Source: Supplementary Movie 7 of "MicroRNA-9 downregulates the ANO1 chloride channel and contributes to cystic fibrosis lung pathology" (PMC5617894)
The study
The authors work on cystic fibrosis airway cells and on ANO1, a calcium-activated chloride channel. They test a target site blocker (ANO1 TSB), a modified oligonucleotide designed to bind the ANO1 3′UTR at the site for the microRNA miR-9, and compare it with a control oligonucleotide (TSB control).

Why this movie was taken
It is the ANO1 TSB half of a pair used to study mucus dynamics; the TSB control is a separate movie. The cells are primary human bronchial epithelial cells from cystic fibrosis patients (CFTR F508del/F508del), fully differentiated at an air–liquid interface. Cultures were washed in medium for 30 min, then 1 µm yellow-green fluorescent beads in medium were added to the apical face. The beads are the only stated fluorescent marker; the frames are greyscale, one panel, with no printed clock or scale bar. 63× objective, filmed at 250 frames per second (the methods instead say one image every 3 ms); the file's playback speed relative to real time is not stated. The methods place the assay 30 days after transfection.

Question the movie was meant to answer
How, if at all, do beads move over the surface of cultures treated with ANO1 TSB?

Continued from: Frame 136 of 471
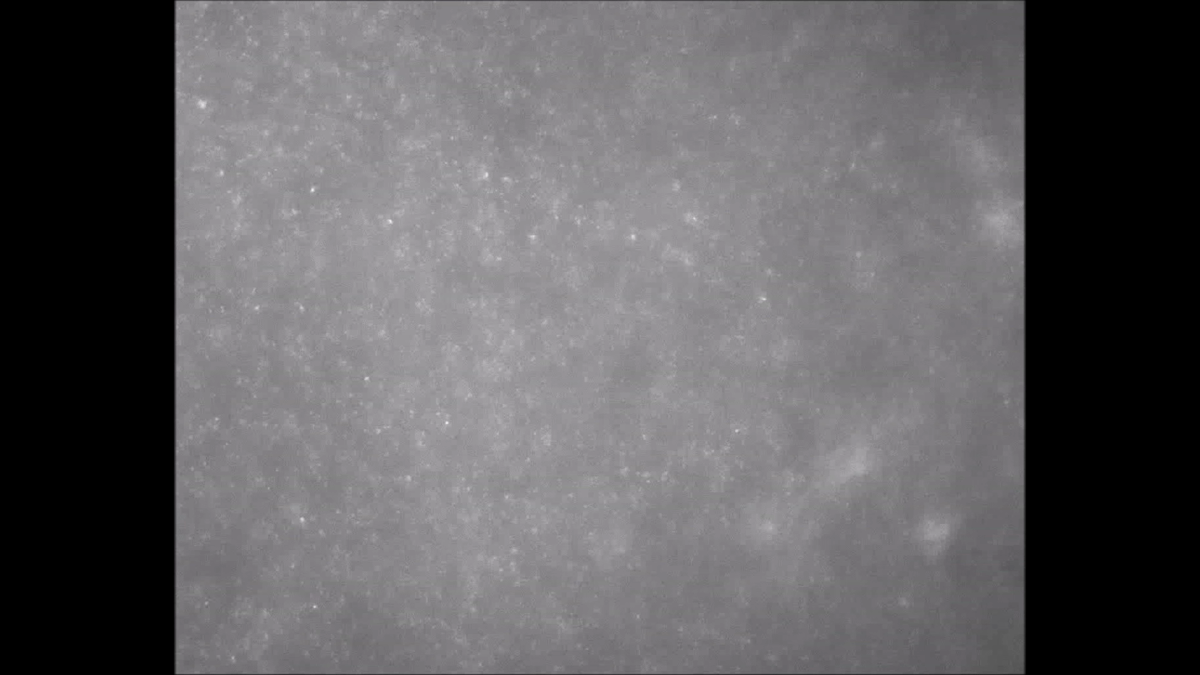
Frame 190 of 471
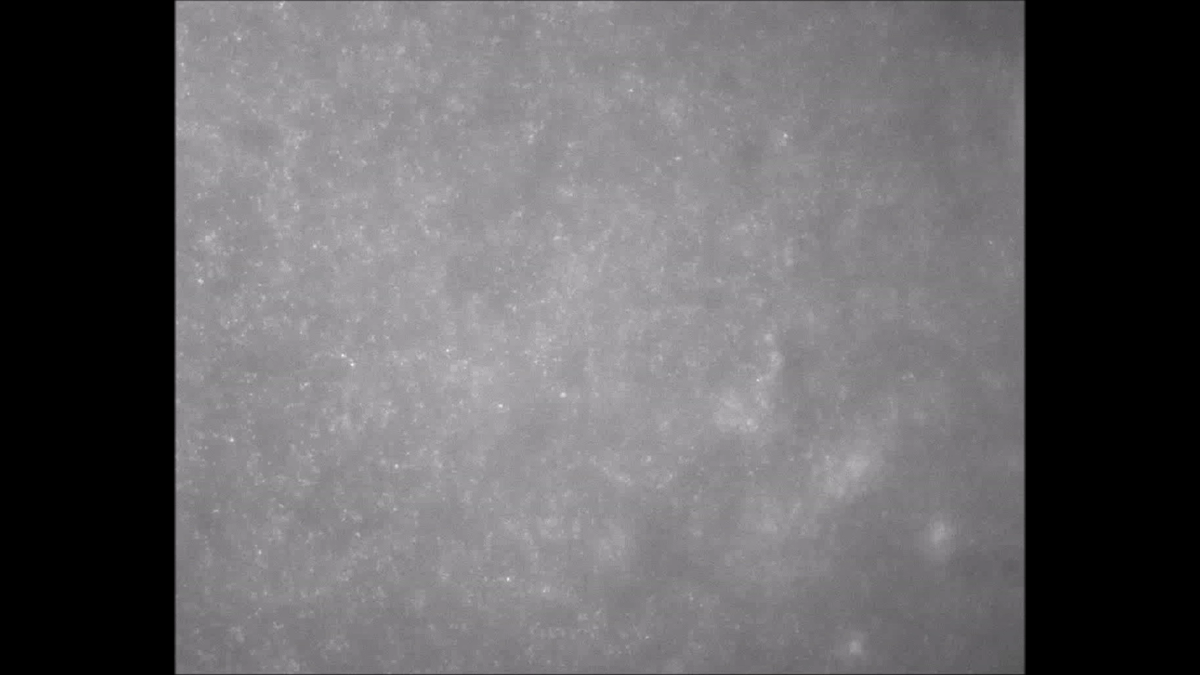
Transport over this epithelium has carried the mucus raft out of view while bringing a faster aggregate through. The raft's lobes reach the margin on the bead-sparse side in turn, lower first, keeping their earlier heading. Meanwhile, a loose bead cluster with a string of puncta emerges beside the tethered elongated mass and moves in fairly even steps toward the end of the field where the raft had been. The string's bright tip goes ahead of the cluster on its bead-sparse side. Cluster and tip keep the same spacing and angle, so a mucus strand probably binds them, and they move about three times as fast as the raft.

I attributed the raft's slowness to its being a large gel; this cluster suggests that height above the cilia, stickiness or local flow matters as much as size. Ciliary drive remains likely, but bulk flow in the medium isn't excluded.

The elongated mass, the patch behind it and the small mass hold their places, so passing flow doesn't free them. A new bright clump below the small mass resembles the earlier arrival there, but its path isn't yet visible.

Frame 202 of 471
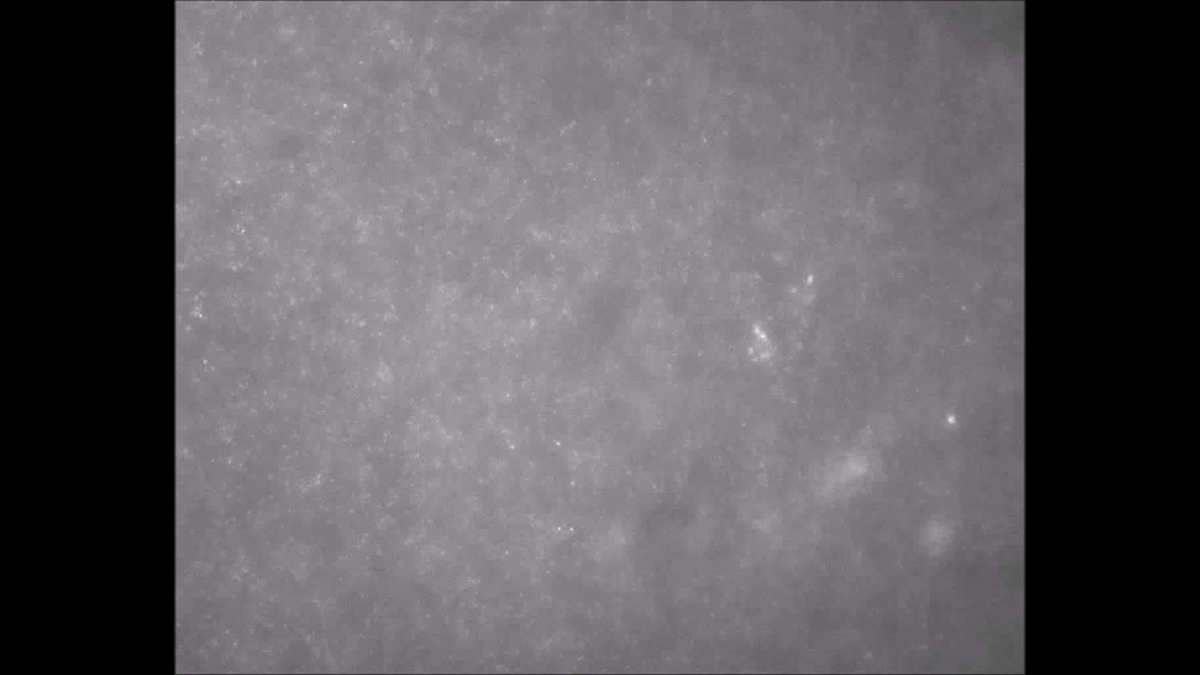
Bead-laden mucus keeps travelling over the epithelium towards the end of the field where the raft had been, so transport has outlasted the raft's exit. The cluster passes the tethered elongated mass in even steps. It tightens from a diffuse patch into a compact knot with distinct beads, although approaching the focal plane could also sharpen it. The tip of its string now starts to swing outward toward the bead-sparse side while keeping its distance from the cluster, so the strand is turning, probably because flow there is a little faster.

The clump below the small mass first advances obliquely; bright patches then appear between the small and elongated masses, and later a compact point lies beyond them. If these are one aggregate, it covers this stretch several times faster than the cluster, though the middle of its path isn't resolved. The tethered masses stay put, so retention beside fast passage persists. The similar headings fit coordinated ciliary drive, but flow in the medium would look much the same.

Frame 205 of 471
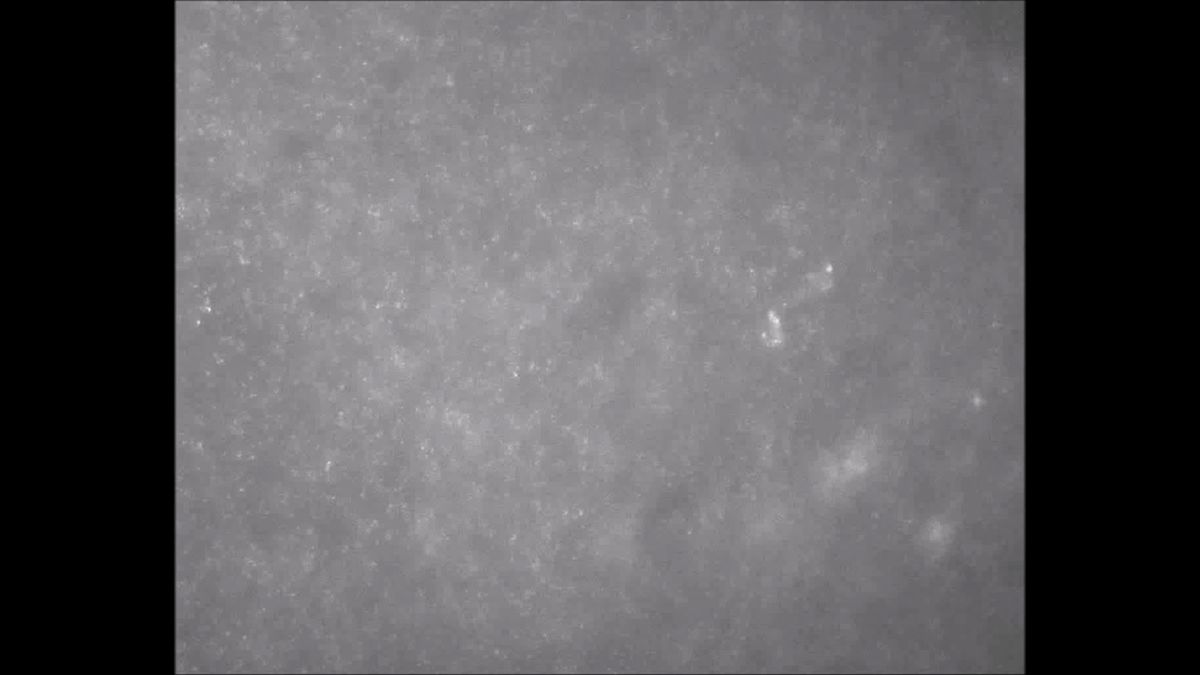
The fluid layer over this epithelium keeps carrying mucus-bound beads one way, but not as a rigid sheet. Only one image change separates the two views, so relative steps can be compared but not true speeds. The compact point beyond the tethered masses goes furthest, roughly half as far again as the bead cluster. A matched pair of fine beads, keeping its spacing, moves about as far as the cluster but more directly toward the end of the field where the raft had been. Ciliary drive that varies locally, or different heights above the cilia, could produce this fanning.

The cluster narrows, and a faint link now joins it to its splayed string. Their bright ends turn slightly while staying about equally far apart, supporting a mucus strand that rotates more than it stretches. The point dims and spreads, perhaps by leaving focus. The elongated mass changes shape and the small one stays in place, so their attachments still resist the flow.

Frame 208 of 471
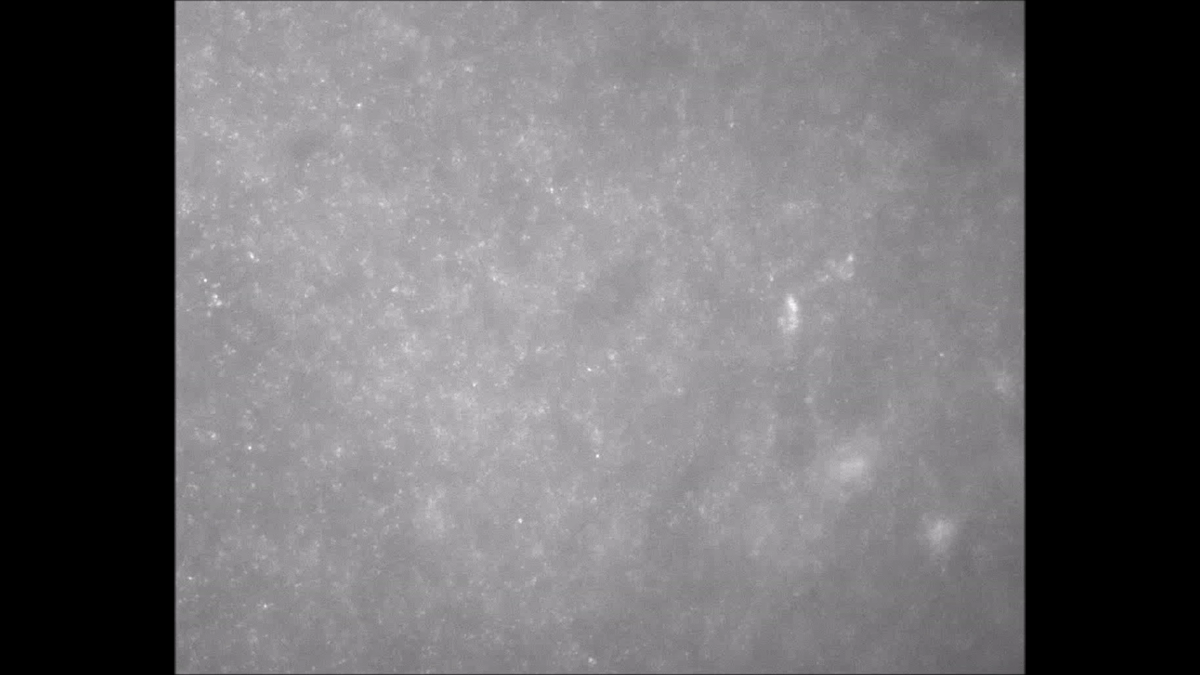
Flow over this epithelium carries the bound beads another step on the same oblique heading, with the same local differences in pace. All the change comes in one image update, so only relative travel is reliable. The diffuse point beyond the tethered masses again goes about half as far again as the cluster. That repeat makes a stable flow gradient across the surface likelier than a passing surge, whether set by ciliary activity or by height in the fluid.

The cluster and the splayed string's bright end keep almost the same spacing while turning further in the same sense, and beads are now visible along the link. This strengthens the case for one mucus strand, probably rotating because its outer end rides in slightly faster fluid.

The leading point spreads into a loose patch, perhaps by leaving focus or because its mucus is loosening. The elongated mass compacts again and the small mass stays in place, so retention continues. Most fine beads can't be matched, and the brighter background reflects image refresh rather than bead arrival.

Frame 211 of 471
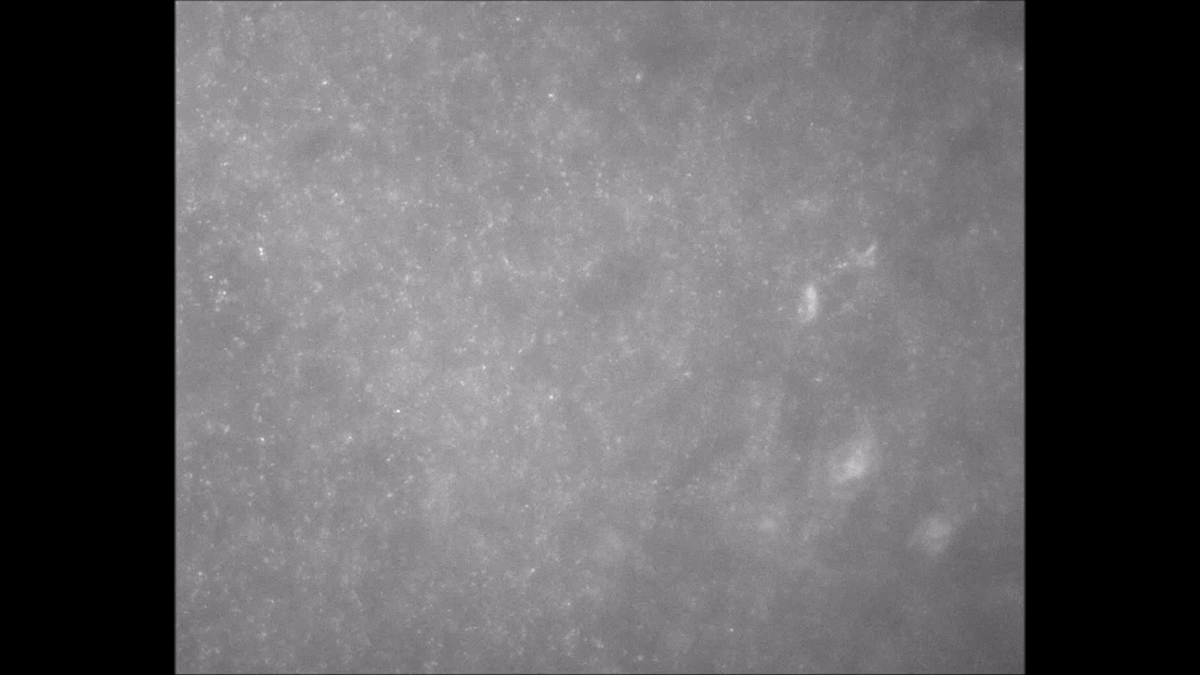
The same oblique flow over the epithelium continues, and its pace now looks graded across the surface. Near the edge of the bead-rich side, a close bead pair and a small group beside it keep their arrangements but advance less than half as far as the mucus-bound cluster, while a bead between that edge and the tethered masses covers an intermediate distance. The leading patch has gone, and one more step at its earlier pace would have taken it just past the margin, so it probably left the view, though defocus isn't excluded. Such a gradient could reflect stronger or better-aligned ciliary beating on one side, or slow beads sitting lower in the fluid or in stickier mucus.

The cluster and string tip swing slightly further round at nearly constant spacing, again fitting one linked strand. The elongated mass stretches along a new oblique axis and the small mass changes shape in place, so local attachments still hold. A diffuse patch brightens behind the elongated mass, perhaps another aggregate, but its origin is unseen.

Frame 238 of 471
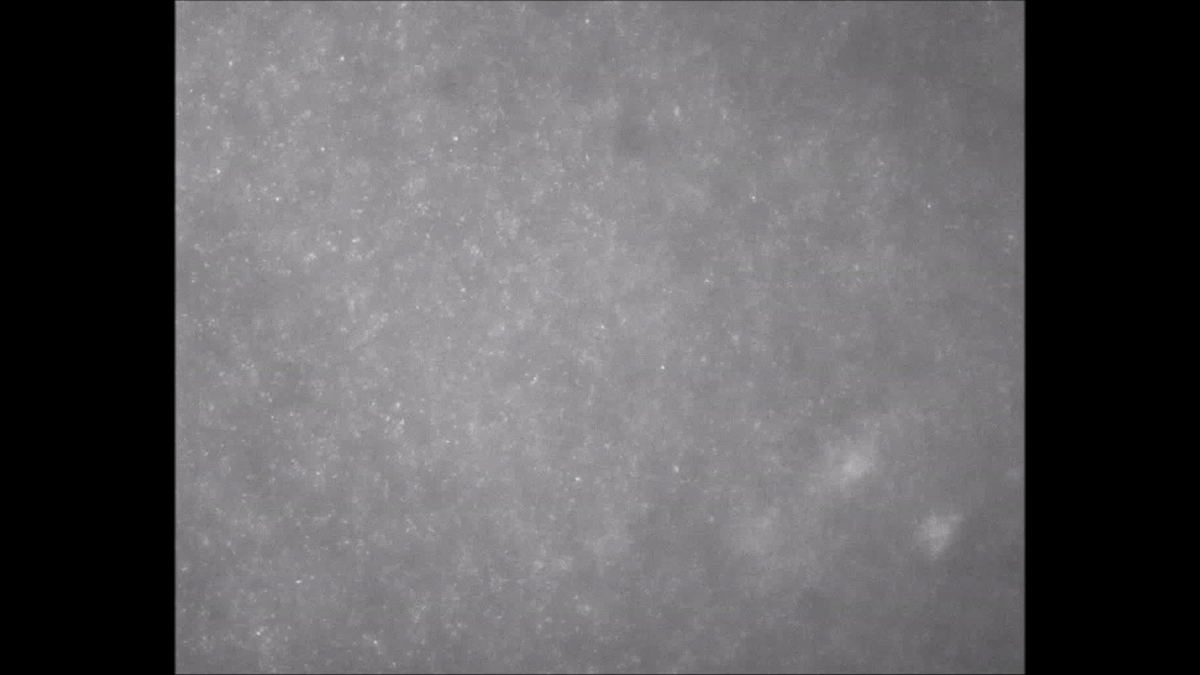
This epithelium now passes both mucus-bound aggregates out along the bead-sparse side, while held material remains. The cluster keeps its earlier pace at first, then speeds up about threefold, turns more sideways and leaves behind its string. The strand no longer rotates; its link fills in and it lengthens by only about a tenth, as a cohesive mucus strand would under a stronger pull.

Another bright clump appears below the small mass, passes between the two tethered masses in two long steps, several times the cluster's early pace, sharpens just beyond them and leaves. This is the third arrival there, and its position between the masses supports my earlier guess that one aggregate took this route. Like the first, it slows beyond the gap, to less than half, just as the cluster is speeding up. The changes are therefore local, not a surge or lull of the whole flow. Aligned cilia could set such lanes, or mucus obstacles could channel flow in the medium.

Fine beads where the raft had been now flow about twice as fast as when it was there, so its gel probably held back the fluid around it. Near the bead-rich edge, the bead pair and neighbouring group only creep. The elongated mass still changes shape in place, and the small mass stays put.

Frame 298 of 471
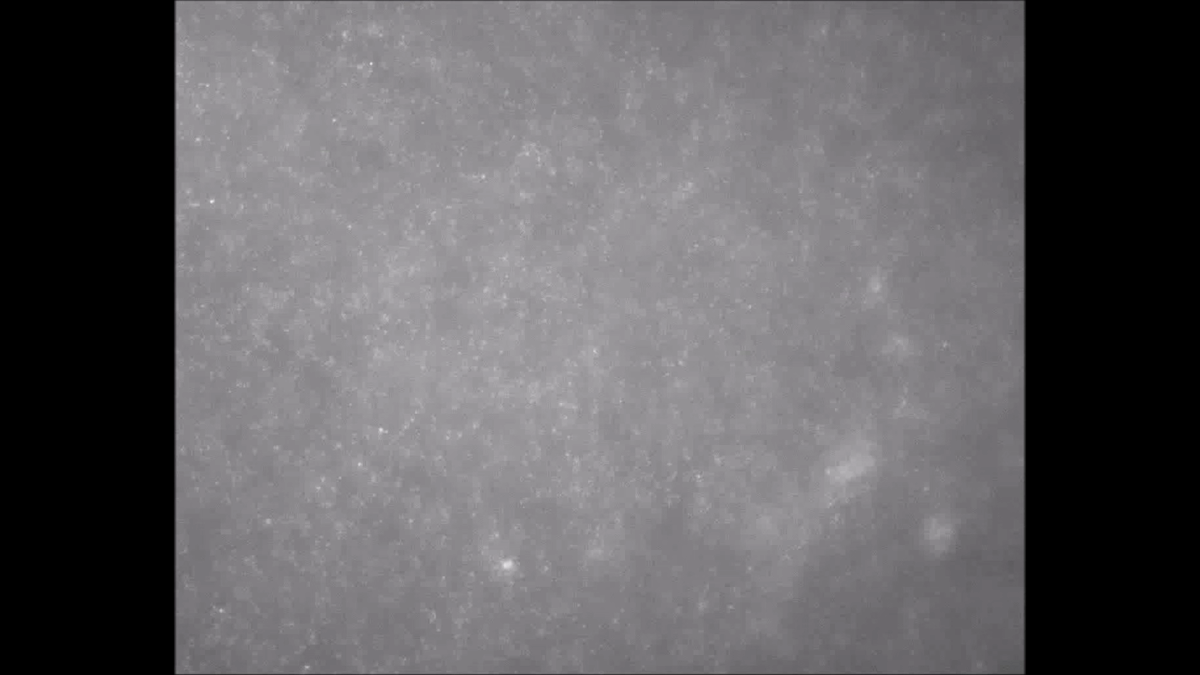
The flow over this epithelium is still bringing in fresh mucus-bound beads after the earlier aggregates left, so delivery continues from upstream. A clump enters midway from the end opposite the raft's former position and moves obliquely toward the held elongated mass, while a second enters nearer the bead-rich side. The second advances in even steps almost straight toward the raft's former end, at about a third of the first clump's pace. Different headings as well as paces support the fanning, graded flow noted before, as expected if ciliary strength or alignment varies locally, though flow around mucus obstacles could also produce it.

The first clump speeds up as it reaches the elongated mass, is hard to separate from it for one image, and emerges on the far side as a compact bright body, so it passes over or beside the held mass without being caught. It then slows and dims, and a chain of soft patches lies beyond, perhaps the same aggregate drawn out by shear with other beads following. Between these routes, a bright point with a companion shifts obliquely at an intermediate pace, then is lost. The elongated and small masses still hold their places, so continuing transport hasn't cleared the tethered material.

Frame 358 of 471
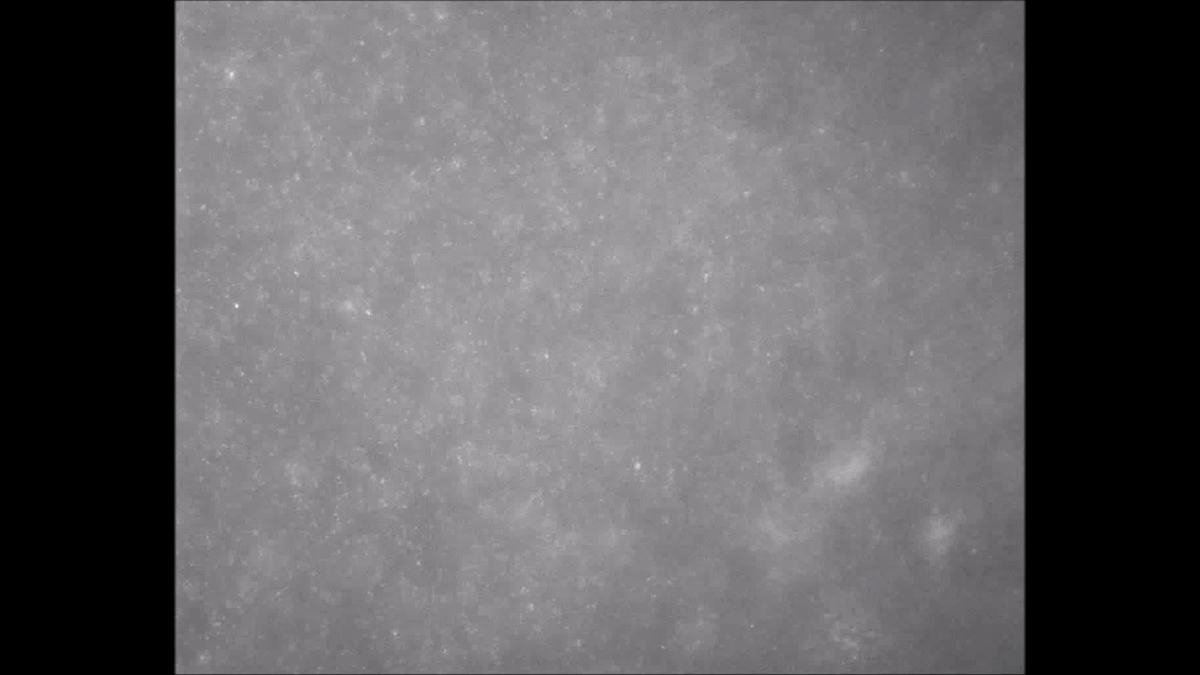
The epithelium keeps moving mucus-bound beads across its surface, and a slow lane near the bead-rich side is now well resolved. The clump that entered there can be followed toward the raft's former end in broadly similar steps, veering slightly toward the bead-sparse side. It starts as a compact bright knot and ends as a faint patch, perhaps because its mucus loosens or because it rises or sinks out of focus.

A second bright clump appears midway, just upstream of the elongated mass, and is lost to view as it would reach that mass. A compact bright point then emerges beyond it on the same line and moves steadily to the bead-sparse margin, in steps three to four times as long as those in the slow lane. The two are probably one clump that crossed the held mass uncaught, as the previous one did, and the flow gradient persists. The chain of soft patches beyond the elongated mass disappears early, so it was probably passing material, not newly captured mucus.

A loose bead cluster arrives from upstream at the end, so supply continues. The elongated and small masses remain held. Persistent lanes fit locally varying ciliary drive, but flow in the added medium remains possible.

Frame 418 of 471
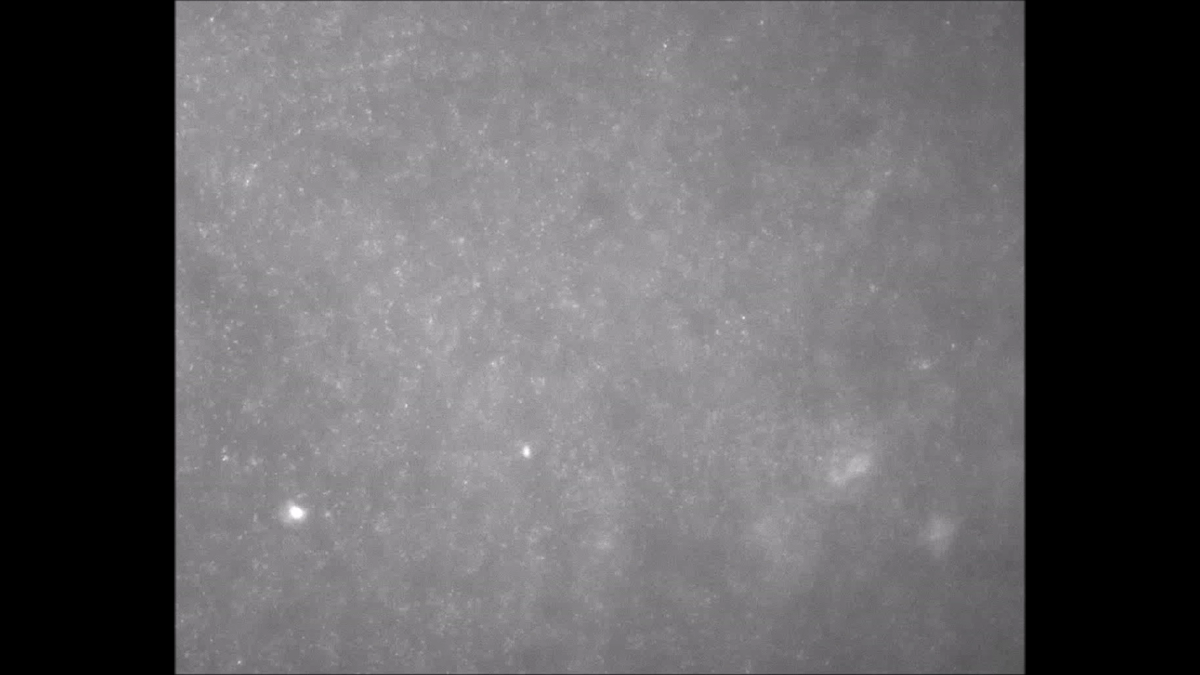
Transport over this epithelium now brings in two compact bright aggregates, probably mucus-bound beads, so supply from upstream continues. The smaller enters from the end opposite the raft's former position and keeps an almost straight course toward that end. The larger appears later at the bead-rich edge and takes a more oblique path toward the bead-sparse side, at first slightly slower. Their courses slowly converge as the gap narrows and turns, so they ride in a shared but non-uniform flow rather than on one rigid sheet. Both gain speed gradually, the larger nearly doubling its pace, while the fine-bead flow over the whole surface stays steady, so they are probably moving into faster lanes rather than riding a surge.

The loose cluster creeps up through the gap between the tethered masses, spreading as it goes, and comes to lie over the elongated mass, which looks broad and bright for a few images, then compacts in place. It takes about six times as many steps as the compact clump that used this gap before, so lanes differ in height or stickiness as well as position. Some of its beads may have stayed on the held mucus, but no lasting growth is clear.

The larger aggregate changes from a diffuse patch to a bright core with a halo, perhaps by coming into focus.

